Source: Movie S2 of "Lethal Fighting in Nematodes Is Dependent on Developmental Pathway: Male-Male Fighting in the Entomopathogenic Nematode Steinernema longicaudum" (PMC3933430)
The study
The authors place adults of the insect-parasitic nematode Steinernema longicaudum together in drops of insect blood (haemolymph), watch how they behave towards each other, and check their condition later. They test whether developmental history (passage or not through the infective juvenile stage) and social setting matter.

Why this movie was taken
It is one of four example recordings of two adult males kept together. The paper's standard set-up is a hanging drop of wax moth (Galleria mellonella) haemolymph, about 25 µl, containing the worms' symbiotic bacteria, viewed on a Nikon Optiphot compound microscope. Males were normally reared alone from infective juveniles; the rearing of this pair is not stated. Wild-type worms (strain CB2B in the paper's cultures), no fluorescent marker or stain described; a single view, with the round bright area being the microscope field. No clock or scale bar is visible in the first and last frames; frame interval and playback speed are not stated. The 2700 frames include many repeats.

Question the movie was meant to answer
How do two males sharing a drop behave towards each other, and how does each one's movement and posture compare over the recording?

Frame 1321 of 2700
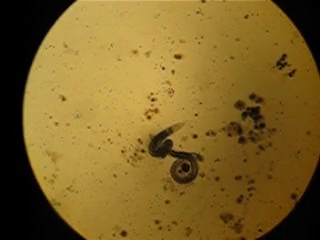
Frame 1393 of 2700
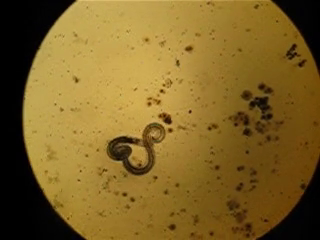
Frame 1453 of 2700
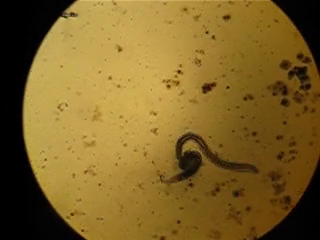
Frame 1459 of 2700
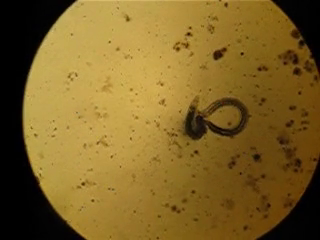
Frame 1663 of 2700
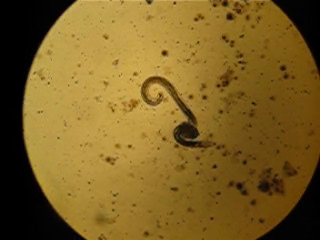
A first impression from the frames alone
The held male's tail coil turns the opposite way before and after his movement collapses, suggesting axial rolling or twisting at the gripped neck. Seen: followed from knot to tail tip, the terminal curl turns clockwise on screen at frames 1309, 1321, 1386, 1393 and 1540. It turns counter-clockwise at 1663, 1694, 1771, 1848, 1855 and 1925, and keeps that sense after release. Known: nematodes in this view bend mainly in the dorsoventral plane, so reversed tail handedness means either a roll of about 180 degrees or a switch from ventral to dorsal curling. The notes treat all these curls as one repeated posture. Inference: the reversal falls in the interval when strong movement stops (about 1580-1650). Rolling the rear while the front is clamped would twist the body near the pharynx, so torsion as well as squeezing could disable him. The order of roll and slowing is unresolved, and other rolls between sampled views are possible.

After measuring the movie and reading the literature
Gripped worm and rival overturn together repeatedly
In one filmed fight, the held male's tail curl reversed eight times before he stopped moving, not once, and the rival's knot was mirrored each time, so the locked pair was turning over as a unit and there is no evidence that the victim was wrung at the neck.

In this fight one male wraps his tail round the front of another, whose rear half stays free. The first reader saw the free tail curl clockwise in five stills and counter-clockwise later, and proposed that the rear had rolled about the clamped neck as the victim failed, so that twisting might disable him.

Both senses are real, but the 'before and after' comes from sparse sampling. Through the kept frames the curl alternates over nine bouts, eight reversals in all, from about 1291 to 1556. Movement stays high after seven of the eight. This meets the reader's own refutation criterion of many earlier flips.

If only the tail rolled, the rival's coil should keep its handedness. A label-free score of the knot alone reverses with the tail in 9 of 9 bouts and 36 of 36 labelled frames, with sign changes every 30-45 frames; the first is the weakest. A test using my labels agrees (94% and 92%, control 98%), though wider crops, where posture dominates, gave only 82/80% and 61/60%. Debris is not mirrored across the turns, one turn being uninformative. So the locked pair turned over as a unit.

What drives it was not tested. The victim's coil crosses the knot and whips straight around the turns, so I infer that his thrashing does the work; the rival could contribute. Movement falls from about 1586 and is minimal at 1606-1621. There the tail again crosses the knot, lingers, and recoils without turning the pair. The final fixed handedness therefore looks like the point where turning stopped, rather than a cause of the collapse. Without dorsal or ventral landmarks a small added twist cannot be excluded.

The regular alternation was found in none of the other three movies. S4, also a front-end grip, shows coil-and-whip strokes, and once the tail curl changes side while the rival's arm keeps its sense. So curl direction alone does not prove a roll, and a victim can be disabled without this cycle. S1 and S3 could not be scored reliably.

The source paper reports strong thrashing that nearly stops within 30 seconds and a bent victim; I found no mention of turning over in the passages retrieved or in Figures 2, 3 and 4. The nearest known turn is the 180-degree flip of sleeping C. elegans; trapped C. elegans also struggle and then go still. What is left as new is a repeated overturning of one locked pair. The torsion hypothesis is not supported.

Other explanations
1. Torsion at the gripped neck (reader). For: front held, tail hand reverses, no landmarks to rule out small twist. Against: the knot reverses with the tail in 9/9 bouts; movement stays high after 7 of 8 reversals; S4's victim is disabled without the cycle. That twist helped disable him: about 0.05, but untested directly.
2. Switch from ventral to dorsal curling without roll. For: S4 frames 208 to 223 look like this. Against in S2: it would not mirror the knot. About 0.05 as main cause in S2.
3. Mirrored or spliced frames, or misassigned worm. Debris is not mirrored at 7 of 8 turns, 1 uninformative, and the held worm is followed to release. Below 0.02.
4. Aggressor drives the turning. Not tested; about 0.2 to 0.3, and compatible with a shared roll.
5. Cause of the stillness (squeezing, spicule injury, exhaustion, quiescence): not separable here.

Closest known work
PMC3933430 (opened): same fight; reports strong thrashing then near-stillness, not the turn-overs.
PMC4099128 (opened, nearest for the turn itself): C. elegans in lethargus makes rapid 180-degree flips about its long axis with a single body bend. Same kind of turn; a lone sleeping worm, not a locked pair.
PMC5384828 (listing only): C. elegans larval flipping in sleep needs sublateral motor neurons.
PMC12205622 (opened): C. elegans held in fungal traps thrashes for about 15-20 min, then becomes quiescent; same struggle-then-still order, slower; no turning over in passages read.
PMC5030097 (opened): deep ventral coils in crawling C. elegans; similar coil shapes, no grip.
Left as new: repeated overturning of two locked worms, in one fight.

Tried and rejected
First unsupervised handedness score (whole pair, all frames) failed: it was dominated by still frames after 1650; a check repeats it on the knot with frames to 1601. Individual whole-pair matches also went the wrong way or tied when postures differed, e.g. 1396/1506 same 0.754-0.755 and 1576/1506 mirror 0.779 v same 0.705 although both CCW. The pixel count at 1451 (13,447) is failed registration and was ignored. No seconds are given: no clock. Roll direction (always one way, or back and forth) cannot be read from a single view.

